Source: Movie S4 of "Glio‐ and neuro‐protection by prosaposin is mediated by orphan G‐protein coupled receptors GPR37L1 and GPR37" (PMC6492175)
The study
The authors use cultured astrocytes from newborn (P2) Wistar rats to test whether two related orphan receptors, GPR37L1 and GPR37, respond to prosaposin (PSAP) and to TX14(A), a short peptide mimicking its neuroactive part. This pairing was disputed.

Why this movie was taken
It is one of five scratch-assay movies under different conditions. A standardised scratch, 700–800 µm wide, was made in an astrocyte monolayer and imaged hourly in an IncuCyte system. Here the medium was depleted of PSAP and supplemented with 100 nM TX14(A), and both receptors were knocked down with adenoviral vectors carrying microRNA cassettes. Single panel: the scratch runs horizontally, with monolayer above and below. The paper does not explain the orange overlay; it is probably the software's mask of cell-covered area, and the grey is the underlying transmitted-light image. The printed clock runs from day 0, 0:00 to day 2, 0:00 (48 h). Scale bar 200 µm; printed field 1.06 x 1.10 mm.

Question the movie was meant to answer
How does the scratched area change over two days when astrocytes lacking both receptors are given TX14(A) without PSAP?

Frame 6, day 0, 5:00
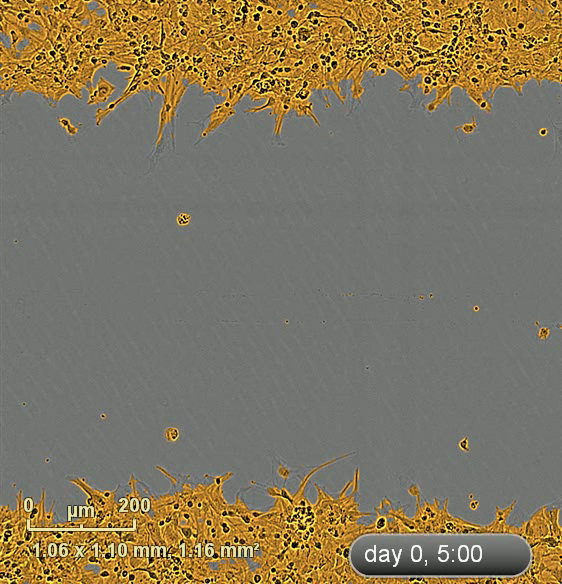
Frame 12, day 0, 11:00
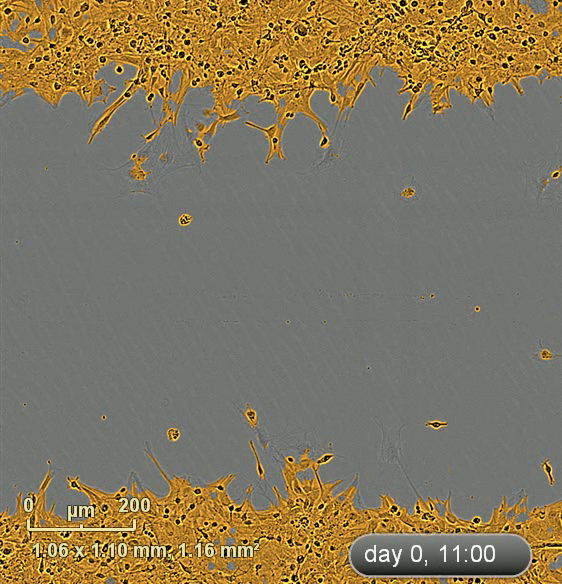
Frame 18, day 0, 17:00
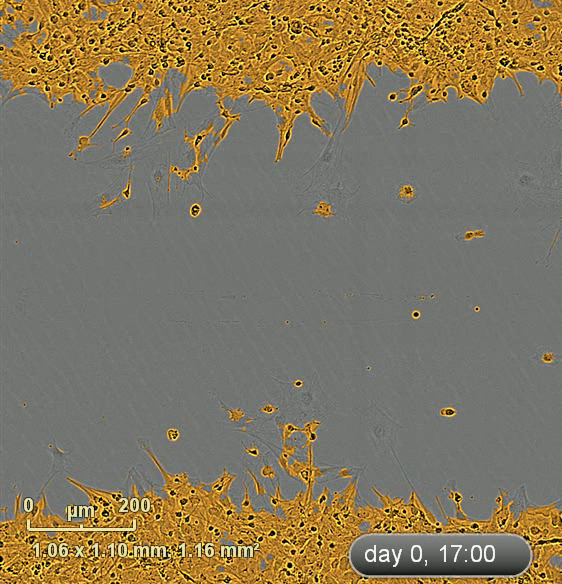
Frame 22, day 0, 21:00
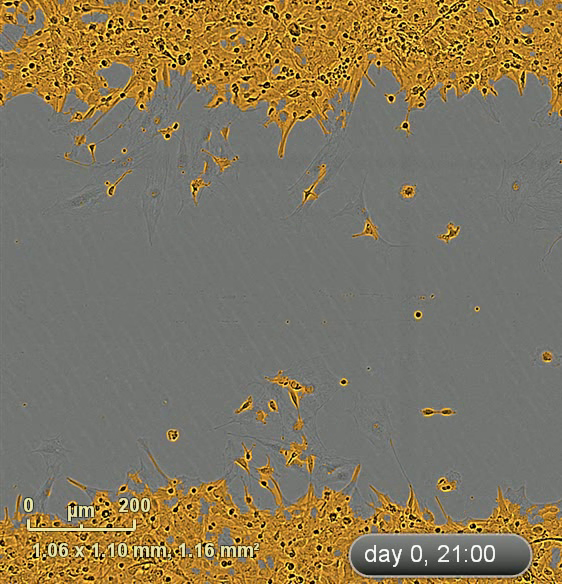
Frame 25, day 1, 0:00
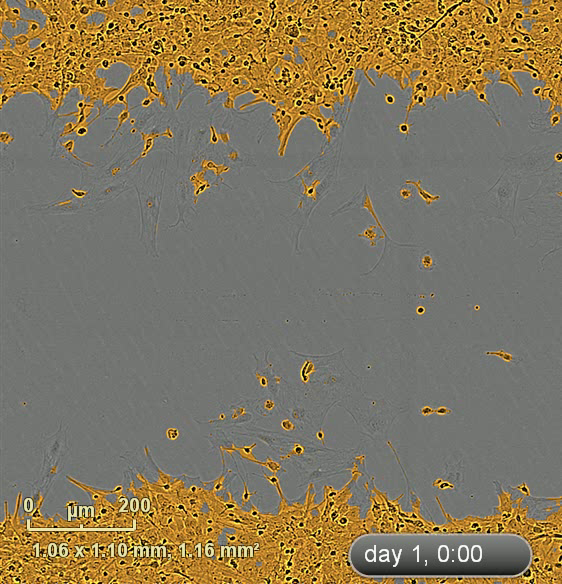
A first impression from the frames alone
Astrocytes in the gap are so thin that the closure mask misses most of them. Thin lamellae and whole flat cells lie outside the overlay from about 5 h. At 48 h the notes estimate that cells and processes reach over roughly 60–70% of the original gap by texture, while the overlay marks about 12%. Part of the apparent failure to close may therefore be a change in cell thickness or spreading rather than absence of cells. Inference: without the ligand–receptor signal, or because these pioneers lack neighbours, astrocytes spread very thinly. A mask-based score would then mix migration, thickness and cohesion.

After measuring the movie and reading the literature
Scratch scoring misses thin astrocytes that crossed
In the two movies scored as failing to heal, flat faint astrocytes had spread over at least about half of the scratch by 48 h although the software overlay marked only 12% and 23% of it; healing was still slower than in the other three movies, which also contained missed thin cells.

What cannot be tested comes first: these movies carry no nuclear, membrane or thickness label, and there is one per condition. What follows is about how cells are scored, not about why they are thin.

After a scratch, astrocytes enter the gap as a crowded sheet or as scattered, very flat cells that barely alter transmitted light. The orange overlay sees mostly the first kind. In the double knock-down movie (S4) it covers 12% of the gap at 48 h. Of 40 random points outside it, I scored 20 on cells, 10 bare and 10 uncertain, putting true coverage at roughly 50-81%. A texture detector gives 70% with the movie's own noise threshold but 37% with a stricter common one. The observation stands at 48 h; at 5 h the missed area is not measurable.

It is not specific to knock-down: unmasked flat cells occur in 5 of 5 movies. In S3, which closes, 15 of 32 unmasked points lay on cells at 24 h, much like S4 at 48 h. The overlay applies nearly the same contrast rule in all five. The movies differ in what follows: 77-78% of thinly occupied pixels become masked within 12 h in the three closing movies, 32% in S4 and 48% in S2. One blind spot thus costs little at 48 h where cells pack in, and much where they do not. S2 scores 23% by overlay, with 16 of 32 unmasked points on cells.

A wound density computed from overlay area gives 92, 23, 91, 13 and 90% for S1 to S5, near the plotted values in 4 of 5; S4 is below its group mean of about 30%. Figure 3a paints the PSAP-depleted gap as almost empty at 48 h, while movie S2 does not look empty. The paper's main contrast survives: half-coverage takes 13-14 h in the closing movies, 36-40 h in S4 and S2. Its apparent size at 48 h shrinks.

That lost signalling thins the cells is not established. S4 has the lowest masked share in full windows, but it overlaps the control vector under a common threshold, and S2 does not share the deficit at lower occupancy. Preferential loss of the following sheet is possible, but pioneers are slowed too.

The nearest paper, on threshold sensitivity of migration assays, together with work on thin astrocytes in phase contrast, makes this a new case of a known measurement problem. What is new is its unequal weight across these conditions.

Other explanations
1) Lost signalling makes each astrocyte spread thinner (first reader), about 15% as main cause. For: in windows at least 90% occupied and away from the sheet, masked share is 0.12 in S4 and 0.20-0.23 in S1, S3, S5; the S4 monolayer falls from 0.958 to 0.884 masked while S5 stays at 0.964. Against: under a common threshold S4 (0.25-0.27) overlaps S5 (0.22-0.30) at 30-90% occupancy, and only 7 S4 windows exist above 90%; S2, also without the signal, is not lower than the closing movies at 30-70% occupancy (0.26-0.32 against 0.13-0.23); thin cells occur in all movies. Windows are repeated over time and not independent.
2) Unmasked area is really bare, under 3%: 20/40 points on cells against 10/40 bare.
3) Migration is merely slower, with the same architecture, about 40%: fits slower occupancy in S4 and S2. Against: at matched 50% coverage masked share is 0.19 (S4), 0.42 (S2), 0.60-0.66 (others).
4) Different overlay settings per movie, under 5%.
5) Cell loss or vector effect in S4, about 15% as contributor: S4 monolayer thins; control vector S5 does not; Figure S6 legend says cells are healthy.

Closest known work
Nearest: PMC3691172 (opened). Same: migration measures depend on image threshold, by as much as 25% on the same images. Differs: 3T3 barrier assays. What is left as new: in this astrocyte data set the shortfall is unequal between conditions at 48 h (S2 and S4 large, S1, S3, S5 small), and so inflates the size of a published contrast.
PMC3866173 (opened): human hNT astrocytes very large, thin and low in contrast, hard to segment; same cause, no wound-score consequence. PMC7991799 (opened): recommends lower thresholds for cells with thin lamella; other cell types. PMC4506581 (opened): IncuCyte area does not separate mechanisms; PC-3 cells. PMC6492175 (source, opened): reports the deficit only. PMC5724489 and PMC7707515 seen as abstracts only; searches 17, 26, 36 returned no title or opening on receptor-dependent thinning or on re-analysis of this assay.

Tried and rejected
First texture detector (99th percentile) failed on specks, missing thin cells plainly visible in S2 and S5; replaced and checked against eye. Thin cells unique to knock-down: rejected, 5/5 movies. Different overlay settings: rejected. Missed area at 5 h: not above baseline. Not run: gap nuclear counts (unlabelled nuclei too faint at about 1.9 um per pixel), thickness (no such data), replicate wells (not supplied).

